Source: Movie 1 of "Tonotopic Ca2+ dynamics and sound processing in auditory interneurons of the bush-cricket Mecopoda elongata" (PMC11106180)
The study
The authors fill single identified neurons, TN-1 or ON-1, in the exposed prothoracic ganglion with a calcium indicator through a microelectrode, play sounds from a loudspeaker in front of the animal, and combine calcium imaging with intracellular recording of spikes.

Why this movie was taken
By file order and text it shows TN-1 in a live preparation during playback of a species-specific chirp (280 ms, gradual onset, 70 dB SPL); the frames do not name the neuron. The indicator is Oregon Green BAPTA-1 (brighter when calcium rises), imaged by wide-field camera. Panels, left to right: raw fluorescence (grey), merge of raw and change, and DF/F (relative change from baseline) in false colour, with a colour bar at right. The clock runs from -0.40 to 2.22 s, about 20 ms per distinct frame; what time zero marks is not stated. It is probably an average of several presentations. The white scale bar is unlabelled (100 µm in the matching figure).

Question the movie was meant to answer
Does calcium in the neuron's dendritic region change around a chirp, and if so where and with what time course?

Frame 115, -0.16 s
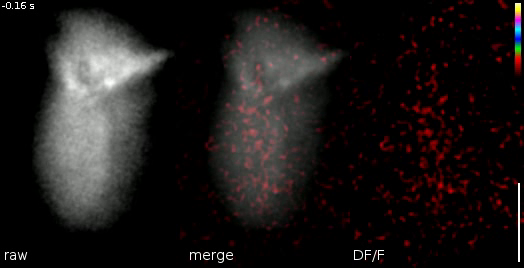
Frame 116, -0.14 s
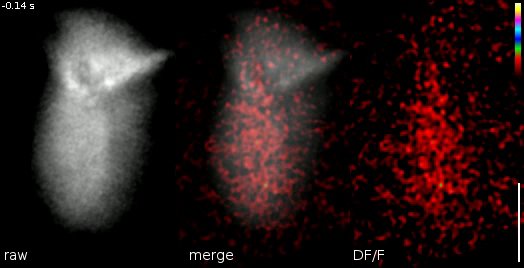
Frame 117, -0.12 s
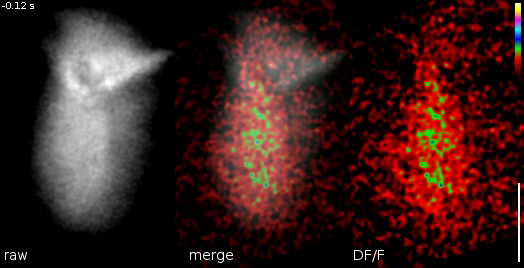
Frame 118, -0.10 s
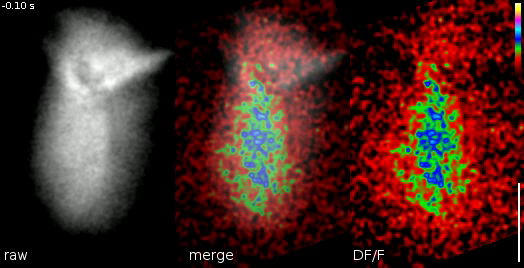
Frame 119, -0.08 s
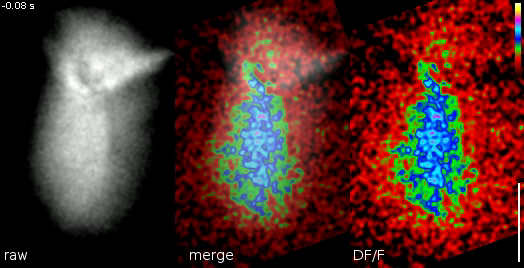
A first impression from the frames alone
TN-1 loads calcium for only about 140 ms, half of a 280 ms chirp, and starts about 100 ms after ON-1 does in its own recording. Frames: raw fluorescence in the core starts up at about -0.18 s, rises clearly by -0.14 s and levels off near -0.04 s. ON-1's chirp movie reportedly rises from about -0.28 s and peaks at a similar clock time. Inference: if the clocks match, TN-1 ignores the quiet early pulses and is driven strongly only once the ramp passes a threshold, so the two cells would divide one chirp by loudness or time. A higher threshold, early inhibition or a spike-gated calcium entry could each cause this. Sound timing is not shown and the clocks may differ.

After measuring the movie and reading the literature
A nerve cell's late calcium start is unproven
Calcium in one recorded TN-1 hearing neuron rises quickly during a chirp, but its apparent 100 ms lag behind one recorded ON-1 neuron rests on subtracting two movie clocks, and the ON-1 clock disagrees about two-fold with the paper's own plot, so the lag is unproven.

What is missing comes first: no movie carries a sound or trigger trace, there is one chirp recording per neuron, and no level or flat-onset test exists. The cause of any lag is therefore untested.

The first reader proposed that TN-1 takes up calcium only in the loud half of a chirp and starts about 100 ms after ON-1, so the cells divide the chirp.

The TN-1 observation holds in its one recording. Fluorescence leaves baseline weakly near -0.22 s, passes 10% of peak at -0.168 s and 90% at -0.071 s, and peaks at -0.02 s, together across the arbor. The one ON-1 movie passes 10% near -0.28 s and peaks at the same clock time. The TN-1 movie is temporally smoothed and the ON-1 movie is not, but smoothing does not create such a lag.

The comparison is unsafe. Against by-eye digitised figures, the TN-1 movie matches Fig. 2c at a stretch of 1.00, but in three of three ON-1 compartments the movie runs about twice as slowly as Fig. 3c (1.90-2.20). On the Fig. 3c axis ON-1 rises as briefly as TN-1 and the lag vanishes. Evidence on which axis is right is divided. For the ON-1 movie clock: its decay constants match the text, Fig. 6cii fits it (0.95, 0.80), and its 20 ms step fits 50 Hz imaging. Against it: Fig. 6cii then peaks about 115 ms after chirp end, not the stated 40-60 ms. The TN-1 time base is also questionable, since its fitted decay (0.59 s) is half the published mean. I put a time-base origin at about 0.5 and a real difference between these two recordings at about 0.35.

Spikes count against the idea that TN-1 ignores the quiet pulses. In Fig. 7f, a single trace, TN-1 fires from early, barely visible pulses, about 186 ms before chirp end; one ON-1 trace in Fig. 9a gives about 181 ms. A TN-1 burst of about 150-165 ms would account for roughly 140 ms of loading; this is inference, since spikes and imaging come from separate recordings and drawn chirps are shorter than the stated 280 ms. TN-1 is not less responsive to tones than ON-1, and no inhibition appeared with the ipsilateral ear cooled. A later array study found only the first chirp pulse without spikes.

The paper plots both time courses and says both rise with the gradual onset. A true difference in dendritic calcium timing is not excluded, but the original frame triggers are needed before the clocks are subtracted.

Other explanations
1. Both movie clocks right, and this TN-1 loaded later than this ON-1 (about 0.35). For: the ON-1 clock evidence above; the TN-1 movie matches Fig. 2c at 1.00. Against: Fig. 3c, slow text decay for TN-1, early TN-1 spikes. Even if real, with one animal each, animal differences are not excluded.
2. Higher TN-1 threshold (about 0.08, a mechanism within 1). Against: TN-1 gives more spikes than ON-1 to 20 ms tones at 70 dB (2.8 vs 1.4 at 10 kHz, 4.8 vs 2.0 at 20 kHz, N = 4 each) and fires on early pulses. No level series.
3. Early inhibition of TN-1 (about 0.03). Against: no hyperpolarisation with the ipsilateral ear cooled (Fig. 7f). Ipsilateral inhibition is not excluded.
4. Sparse first spikes add little calcium, so loading trails spiking (about 0.15; compatible with 1 or with the best reading). For: weak foot at -0.22 s, sparse first spikes in Fig. 7f. Against: the foot may be smoothing; the calcium-spike relation saturates (Fig. 6b).
5. Smoothing or saturation alone: rejected as the source of 100 ms.

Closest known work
PMC11106180 (source, opened): same recordings; plots both time courses and example spikes; no lag claimed.
PMC13198461 (opened, keyword passages only): array recording in the Mecopoda elongata prothoracic ganglion during a chirp; only the first of 13 pulses failed to elicit spikes. Same species, ganglion and signal type; differs in being extracellular spikes and field potentials, without dendritic calcium or an identified ON-1 comparison. It speaks against silence through the quiet half of the chirp, though not specifically for TN-1 dendrites.
PMC6182671 and PMC9822282 (abstracts only): katydid interneuron selectivity and a review of local neurons; nothing on this timing in the abstracts.
Left as new: only the two-fold time-axis mismatch between Movie 2 and Fig. 3c, a data-labelling point, and an untested possibility of different dendritic calcium timing.

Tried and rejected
Smoothing as the cause: centred and causal filters on the ON-1 trace do not create 100 ms. Saturation: negligible. One bright patch: t50 uniform in 45 tiles. Tone movies as an onset control: smoothed, few presentations, jumps at segment joins. My first ON-1 ROI labels swapped sides: by Fig. 3a left is dendrite, right axon, left bend SGZ; corrected in a check, and the clock lag holds on either side. My first draft gave the time-base explanation 0.7; I lowered it to about 0.5 because Fig. 6cii, the text decay constants and the frame step favour the ON-1 movie clock.

